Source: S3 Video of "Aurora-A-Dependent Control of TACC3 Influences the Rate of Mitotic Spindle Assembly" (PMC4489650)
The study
The authors examine how the mitotic kinase Aurora-A and its substrate TACC3, a microtubule-associated protein, interact. They edit both copies of the TACC3 gene in DT40 cells, a chicken B cell line grown in suspension, and compare mitosis in the mutants with wild type.

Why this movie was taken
It is one of a set of live recordings of wild-type and TACC3 mutant cells. The cell here is TACC3-DEL: both gene copies lack exons 5-9 (amino acids 486-701), which removes the clathrin interaction domain, including an Aurora-A phosphorylation site; the ch-TOG-binding region is kept. The cell was transfected with GFP-tubulin, the only marker, shown in grey, which reports tubulin and microtubules. DNA is not labelled. Single panel, spinning-disc confocal, one frame every 3 min; some frames in the file are repeats. No clock or scale bar is visible in the frames seen, and the pixel size is not given.

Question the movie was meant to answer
How are the microtubules organised over time as a cell with this TACC3 deletion goes through mitosis?

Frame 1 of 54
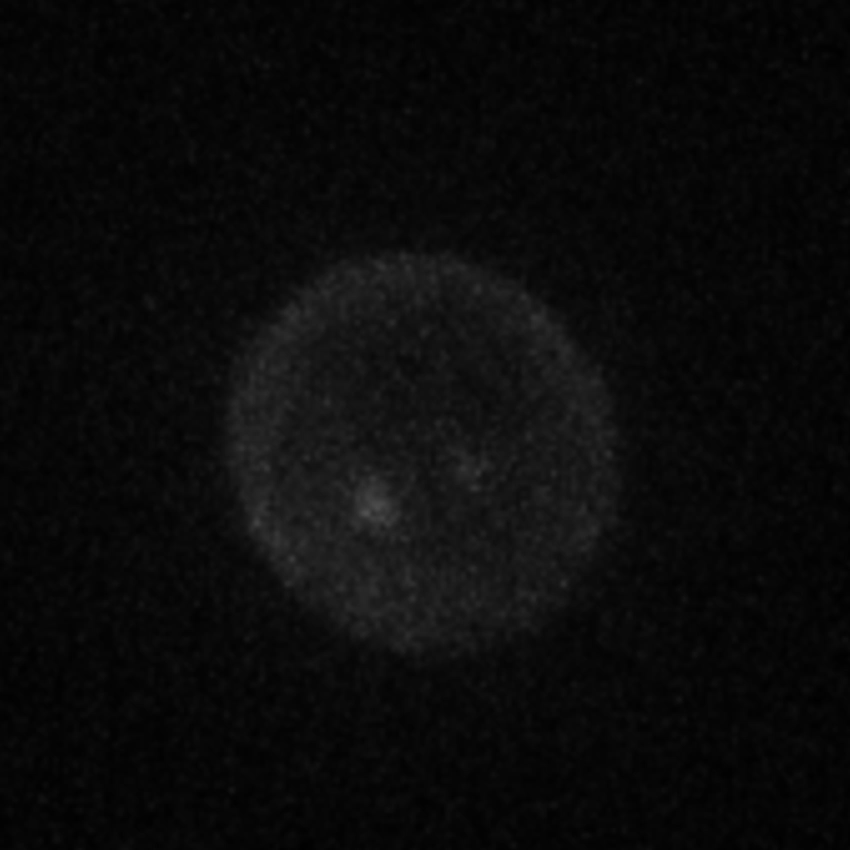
This DT40 B cell appears to be in prophase or close to it, with its centrosomes already separated and nucleating microtubules but no spindle yet built. GFP-tubulin concentrates in two compact foci about a quarter of a cell diameter apart, most likely the two centrosomes with small asters. One is brighter, either because it nucleates more microtubules or because its partner lies partly out of the focal plane. The foci sit beside a large, dim region that excludes tubulin, probably the nucleus still enclosed by its envelope, although DNA is unlabelled. The rest of the tubulin is diffuse in the surrounding cytoplasm, a pool of largely unassembled subunits.

Normally, Aurora-A promotes centrosome maturation, and after envelope breakdown the asters and chromatin-driven nucleation produce a bipolar spindle. In other vertebrate cells, Aurora-A phosphorylates TACC3 so that it binds clathrin, and together with ch-TOG the complex loads onto spindle microtubules and crosslinks kinetochore fibres. Here TACC3 lacks the clathrin interaction domain but keeps its ch-TOG-binding region, so the movie tests whether two poles and an ordered spindle can form, hold and divide the cell without that link. Nothing in this frame yet reveals a defect.

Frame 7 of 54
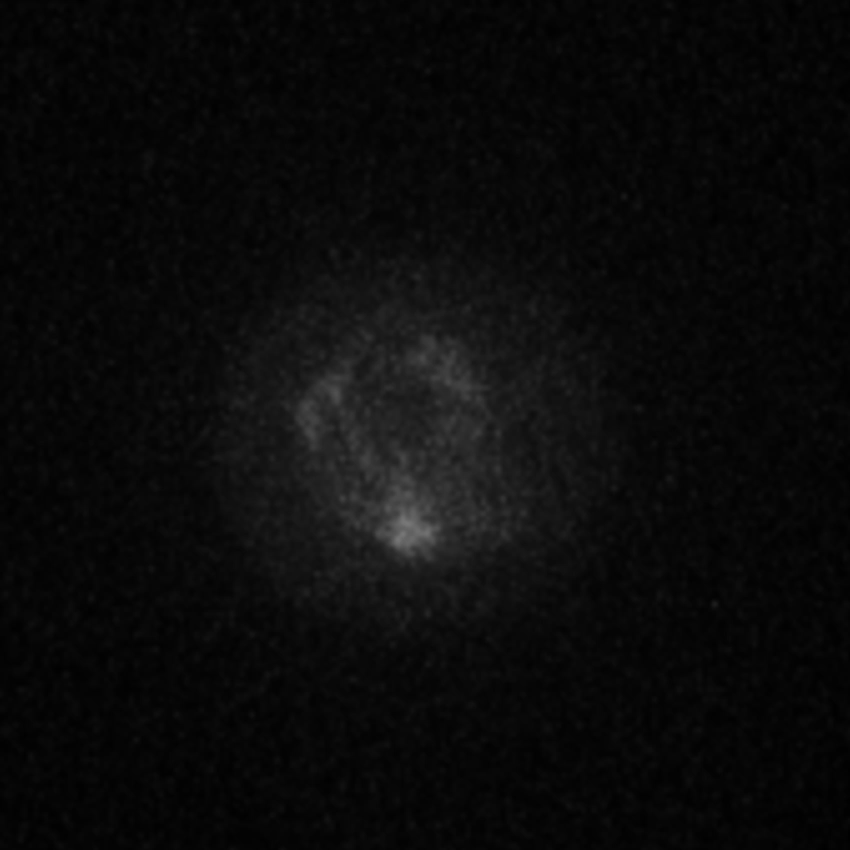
The cell has entered prometaphase and its microtubules are now assembling where the nucleus was, but they have not formed a clear bipolar spindle. The two asters first moved farther apart along the nuclear edge, as motors such as Eg5 and dynein drive in other cells. Then, within one recorded time point, GFP-tubulin appeared as patches and strands around and across the formerly tubulin-poor region, so the nuclear envelope had probably broken down. As signal in the cell's interior nearly doubled, the peripheral cytoplasm dimmed by about a third. Whole-cell fluorescence held level, so this is not bleaching but fits subunits being drawn into polymer, though a focus shift could add to it.

The microtubules now converge on one strong pole and arch around a dim centre, probably chromosomes, towards two weaker clusters on the far side. These clusters could be a split or poorly focused second pole, or chromatin-nucleated microtubules not yet gathered in. Early wild-type prometaphase can also look untidy, and a pole may lie out of plane, so a TACC3 defect is not yet established.

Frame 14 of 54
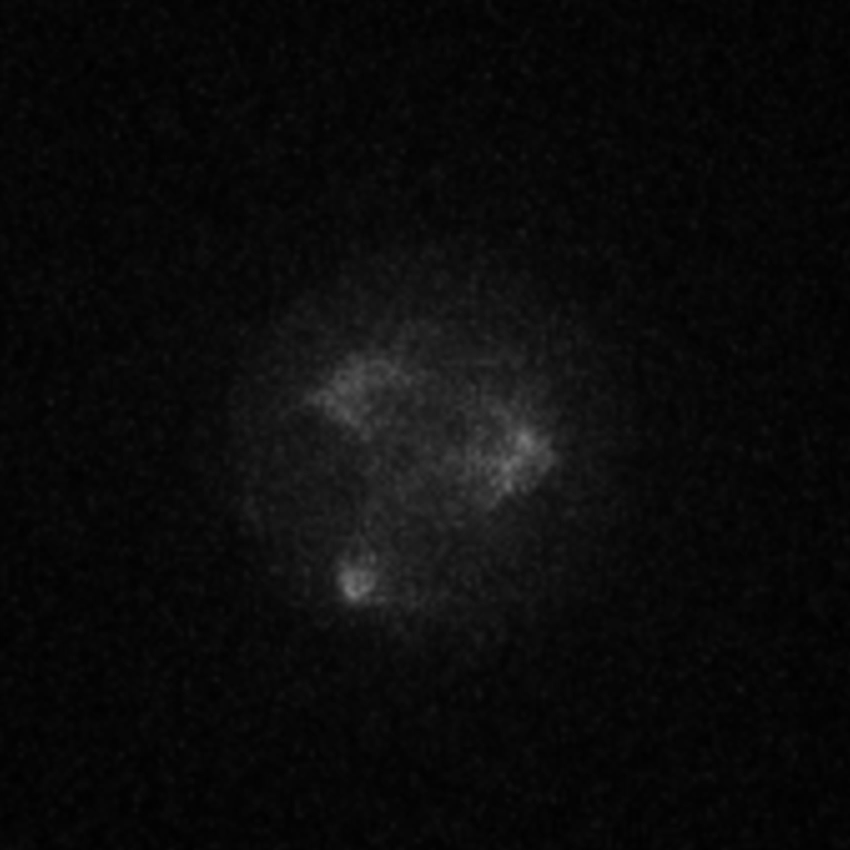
The cell now holds a three-poled microtubule array instead of resolving into a bipolar spindle. The strong pole and the two weaker clusters from early prometaphase all persist over about 15 min. They turn together by about a quarter turn, so either the spindle rotates or this suspended cell rolls, and they also spread apart, their mean spacing growing by more than a third. Outward sliding, as Eg5 does in other cells, would push poles apart like this, though tilting could add to it. Strands link the strong pole to both others, and one former weak cluster has tightened into a compact focus, probably by minus-end gathering or local nucleation.

This persistence weakens the idea of chromatin-nucleated microtubules merely awaiting capture. Because only two foci were seen at the start, one pole may have split, or an acentrosomal pole may have formed. A centrosome detached from its pole, as happens in DT40 cells lacking HSET (PMC4802056), or an extra one hidden earlier, is also possible. Losing TACC3–clathrin links could leave poles less able to resist spindle forces, but one cell cannot prove that. No anaphase has begun, perhaps because poorly attached kinetochores keep the spindle checkpoint active.

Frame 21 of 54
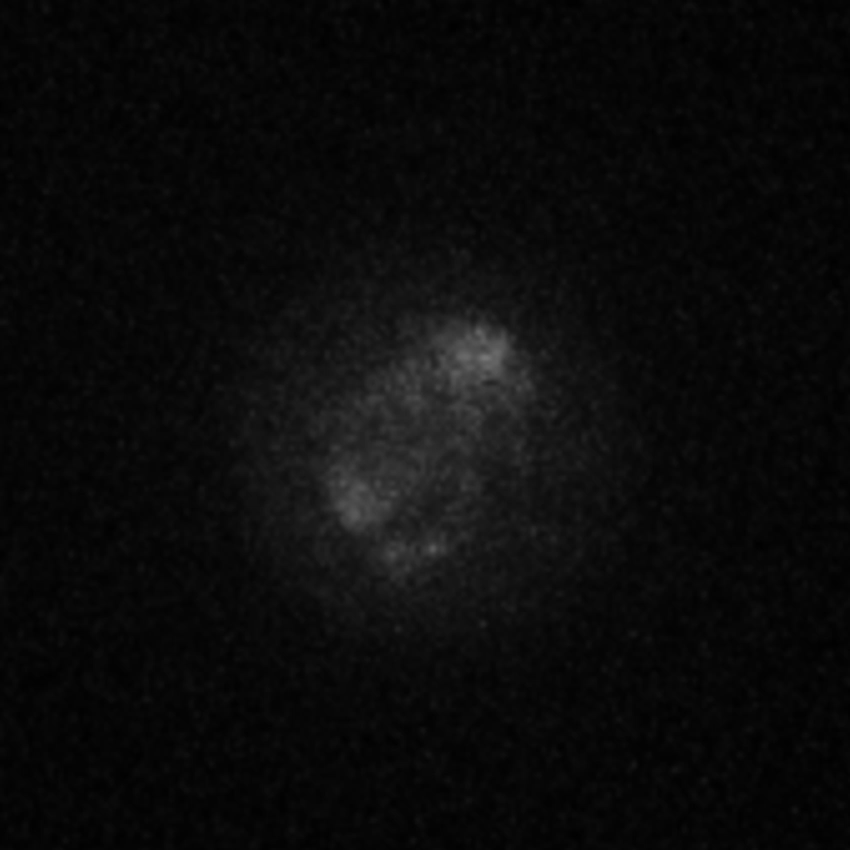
The spindle is drawing towards a two-sided shape, because the third pole now lies beside one of the other two. For most of the interval all three poles stayed widely spaced while the array kept turning. Meanwhile the once-compact third focus loosened and dimmed, either losing microtubules or leaving the focal plane. Then, within one or two recorded time points, its distance to its neighbour fell by more than half. It moved against the general rotation, so in-plane turning alone cannot explain the approach, although tilting in depth could.

If real, this is pole clustering: in other cells, dynein and kinesin-14 (HSET) slide minus ends together, and a spindle with extra poles can become pseudo-bipolar this way. The third pole is now two small, weak spots, suggesting poor focusing or fragmentation. Diffuse microtubules span the gap to the dominant pole, and there is still no sign of anaphase. The deletion therefore does not appear to block pole gathering, but whether this arrangement holds is unknown.

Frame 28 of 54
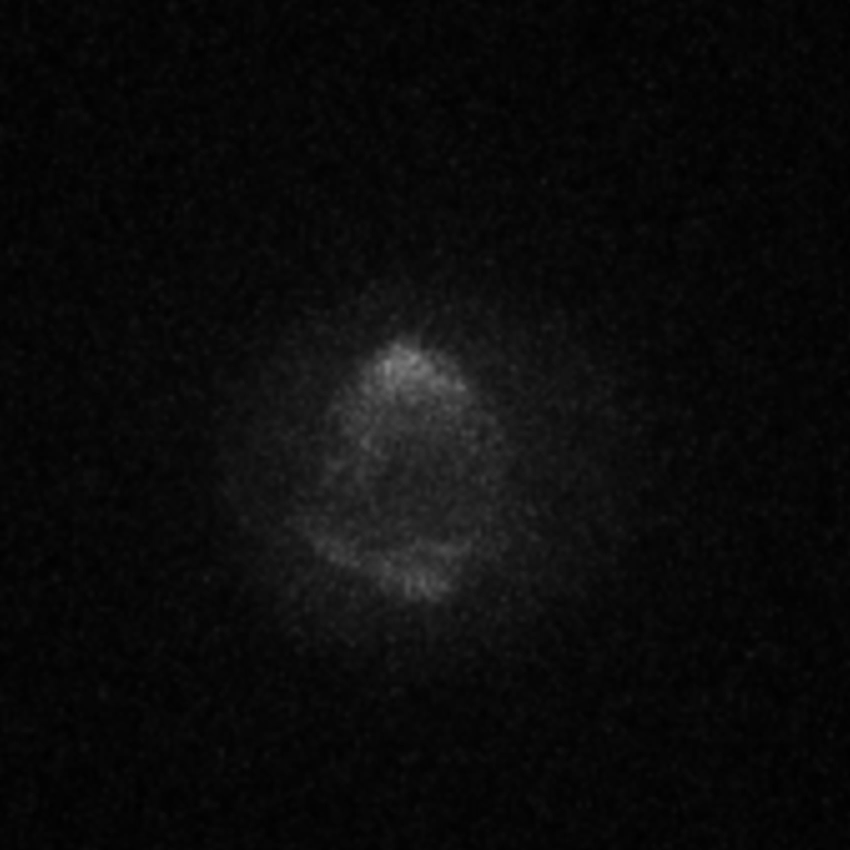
The third pole has joined its neighbour, so the cell now has a roughly bipolar spindle, although the rebuilt pole does not stay tightly focused. The gap between the two weak clusters filled with GFP-tubulin within one recorded time point. The joint pole then narrowed into a tapered cap opposite the dominant pole, with faint fibres flanking the dim centre. The two-poled layout holds for about 12 min, which favours true pole clustering over a mere tilt, although a roll stacking two poles in depth is not excluded. If real, minus-end gathering can work without the TACC3–clathrin link.

The joint pole remains broader than the dominant one throughout, and an arm reaches sideways from it at several time points, including the last two. It is therefore persistently loose rather than briefly frayed: it may lack cohesion, or hold a fragment that is only partly gathered and passes in and out of focus as the array turns. Pole separation changes little overall and the cell stays round, so there is no sign of anaphase. A checkpoint held on by unstable kinetochore attachments would fit, but neither is visible here.

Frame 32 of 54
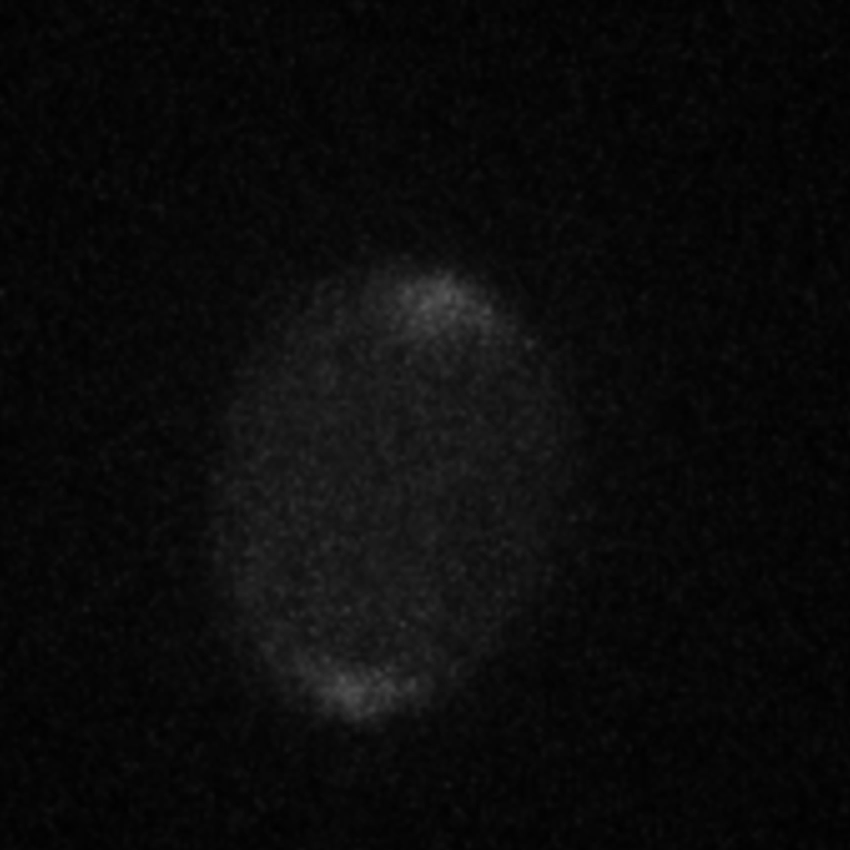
The cell has entered anaphase: its spindle poles have sprung apart and the cell has elongated with them. Just before, the poles stayed broad and ragged; they drew about a third closer for one time point and then partly reopened, through spindle shortening or a tilt in depth. A wild-type cell recorded the same way also brought its poles about a quarter closer before anaphase, so this need not be a mutant defect. Then, within one recorded time point, their separation roughly doubled, and each now sits against the cortex at one end of an oval cell. Tilting alone would not explain the elongation, so this is probably anaphase B, driven in other cells by cortical dynein pulling on astral microtubules and by midzone sliding.

Mitotic exit was delayed, not blocked: it came 54–60 min after apparent envelope breakdown, against about 24 min in that wild-type cell. If the checkpoint was holding the cell, it has now been satisfied or overridden. GFP-tubulin remains as a broad cap at each pole, with only diffuse signal between, as in the wild-type cell at this stage, so a central spindle is either sparse or not yet resolved. No furrow is visible, and without a DNA marker, accurate chromosome segregation cannot be judged.

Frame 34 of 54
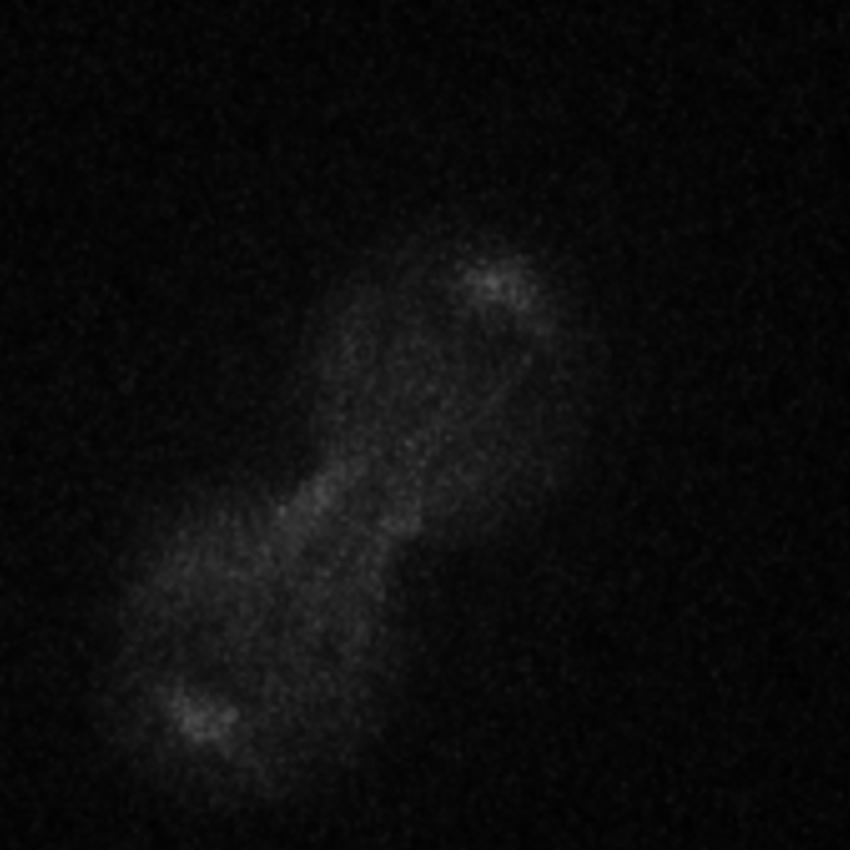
The cell is now in cytokinesis, with a cleavage furrow closing between the two poles and two daughters of similar size taking shape. Within one recorded time point the oval cell has pinched at its middle to somewhat under half its former width, while the poles have moved about another third farther apart, so anaphase B continued as the furrow formed. In other animal cells, midzone microtubules and centralspindlin activate RhoA at the equator, and an actomyosin ring contracts there; neither is labelled here.

GFP-tubulin is now enriched along both sides of the neck, probably interzonal microtubules being bundled by the ingressing furrow. The central spindle was therefore more likely immature than absent in the last note. Each pole keeps a compact cap near the far cortex.

Only one furrow and two lobes are visible, so the earlier third pole has not produced a three-way division in this plane. Clustering thus allowed two-way cleavage without the TACC3–clathrin link, but merotelic attachments left from the multipolar stage could still have missegregated chromosomes.

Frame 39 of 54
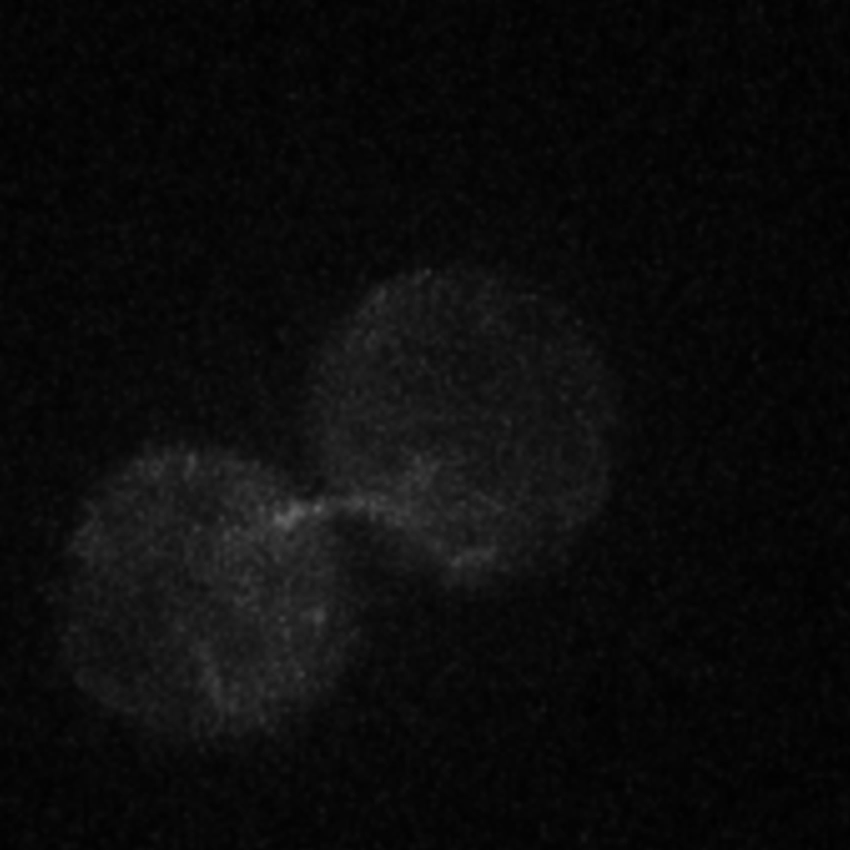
The cell has completed furrow ingression and is now two round daughters of similar size joined by a thin intercellular bridge. The closing happened within one time point: the furrow compacted the interzonal microtubules into a single bright GFP-tubulin bundle, supporting the earlier view that the central spindle was immature rather than absent. The polar caps faded at the same step, probably as spindle microtubules disassembled when mitotic kinase activity fell, though the poles may also have left the focal plane.

Over roughly the next 10 min the bundle thinned, dimmed and finally bent as the daughters shifted against each other. It still spans the gap, so abscission is not evident, and no midbody gap is resolved. Fainter strands and cortical GFP-tubulin within the daughters suggest interphase microtubule arrays forming.

A stable two-way division thus followed the multipolar stage without the TACC3–clathrin link, but whether each daughter received a full chromosome set remains unknown.

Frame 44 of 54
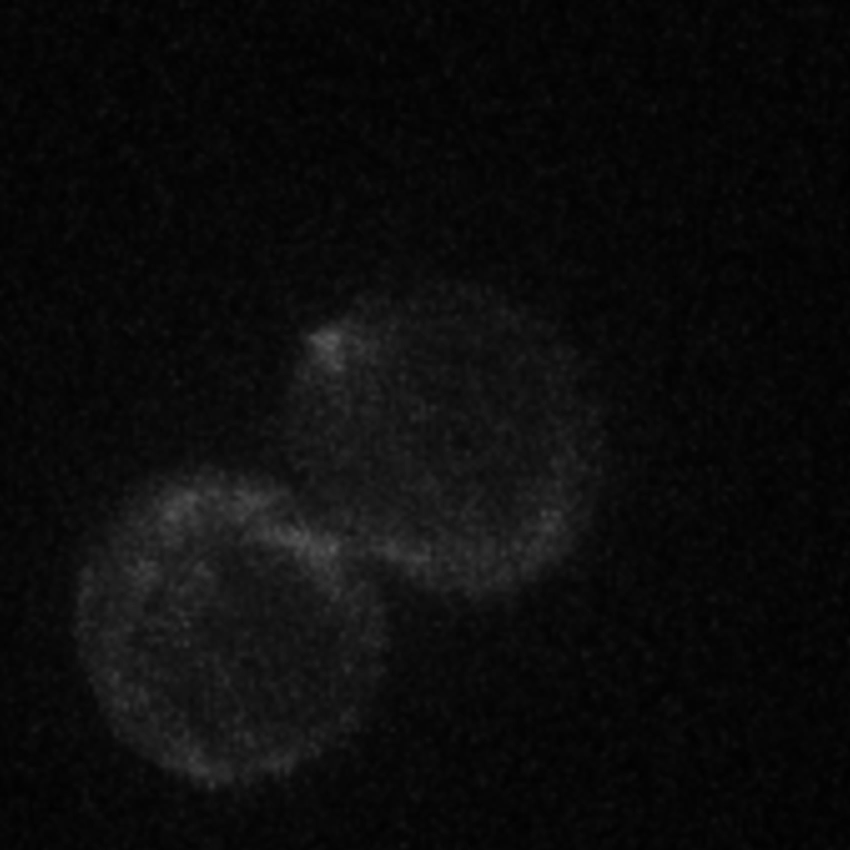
Both daughters are now rebuilding interphase organisation while remaining joined at a narrow bridge. In the daughter whose bridge end is brighter, GFP-tubulin has shifted from a fairly even haze to a peripheral shell around a large, dim centre, probably a re-formed nucleus excluding tubulin, though a change of focal plane could contribute. The other daughter has gained a compact cortical focus away from the bridge that persists and broadens, probably its centrosome nucleating a new array or rotating into focus.

The bridge bundle first stayed continuous and curved between the cells, then resolved within one time point into two bright stubs facing each other across a dim gap, which remains. This could be the midbody's dense overlap zone, early loss of bridge microtubules, or a bridge tilted out of plane. The daughters still abut, so abscission is not established. No re-fusion is evident, so the two-way division is holding; chromosome content remains unknown.

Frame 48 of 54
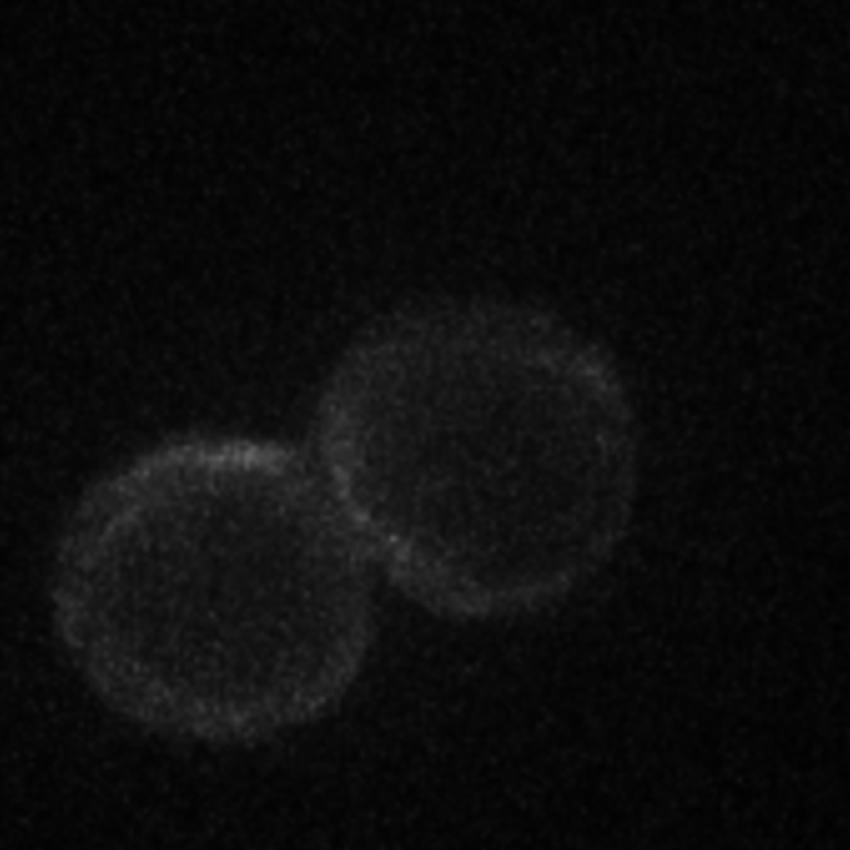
Both daughters now have an interphase-like layout, with GFP-tubulin in a thin peripheral shell around a large dim centre. The second daughter has caught up with the first, its shell becoming clear over the last one or two time points. The centre is probably a re-formed nucleus, as lymphoid cells have little cytoplasm around theirs. No extra tubulin-poor compartment is resolved, but small micronuclei could be missed.

The second daughter's cortical focus disappeared within one time point, so it more likely turned out of the focal plane than marked a growing array. The first daughter instead shows a brighter cortical arc near the contact, and the second a weaker patch on its facing rim, possibly microtubules around their centrosomes.

The two bridge stubs persisted briefly, then lost their distinct outline, leaving a faint strand and a tiny spot at the contact. The bridge may have tilted out of plane as the daughters shifted, or its microtubules may be disassembling, with the spot a possible midbody remnant; one optical plane cannot decide. Total fluorescence holds steady, so bleaching is not the cause. The daughters still touch, so abscission remains unproven.

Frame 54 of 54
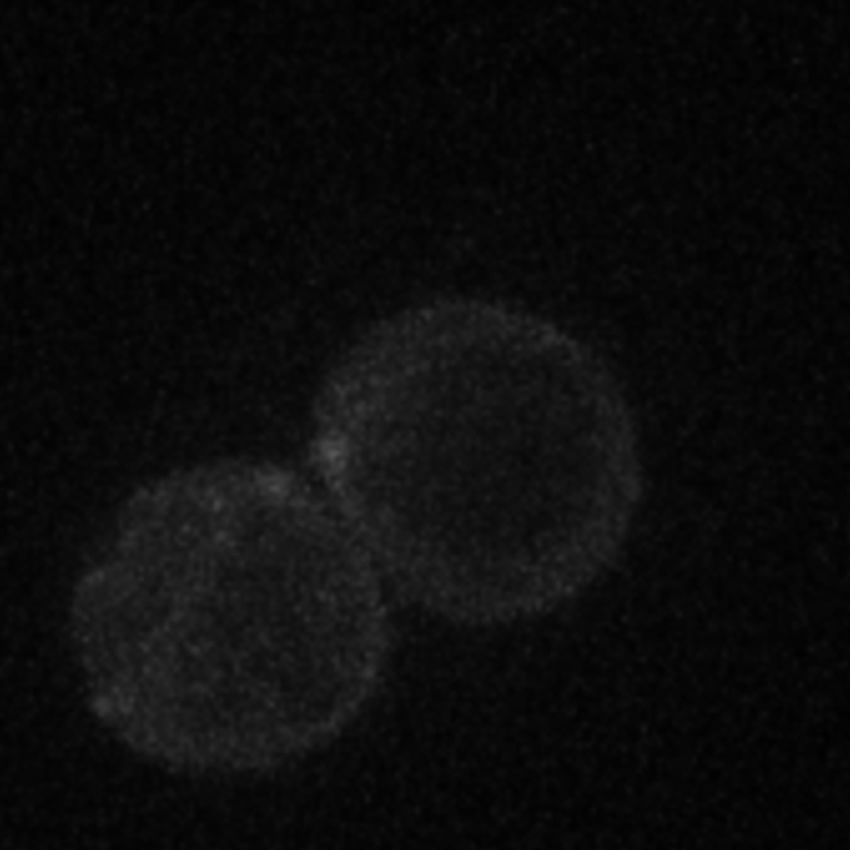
The daughters are probably still tethered, or only just separating, as GFP-tubulin reappears in two foci facing each other across the edge of their contact. The foci drew slightly together, a strand briefly joined them, and by the end a dim gap parted them again. They could be bridge ends turned back into focus, or centrosomes near the bridge, as seen before abscission in human cells and zebrafish embryos (PMC8933627), though not in every cell line (PMC2893098).

The wild-type cell recorded the same way supports a normal late stage: paired tubulin patches flank its thin bridge for about 20 min, and its daughters part about 42 min after anaphase. Here 45 min have passed, so slow abscission is not evident; without a centrosome or midbody marker, abscission remains unproven.

The first daughter loses its clear shell and dim centre within one or two time points, while the second keeps a dim centre. A cut above or below the first nucleus is likelier than a return to mitosis, since no spindle forms.

The movie thus ends with two similar-sized daughters: despite the TACC3 deletion, this cell gathered its extra pole and divided in two after a delay, with chromosome segregation untested.

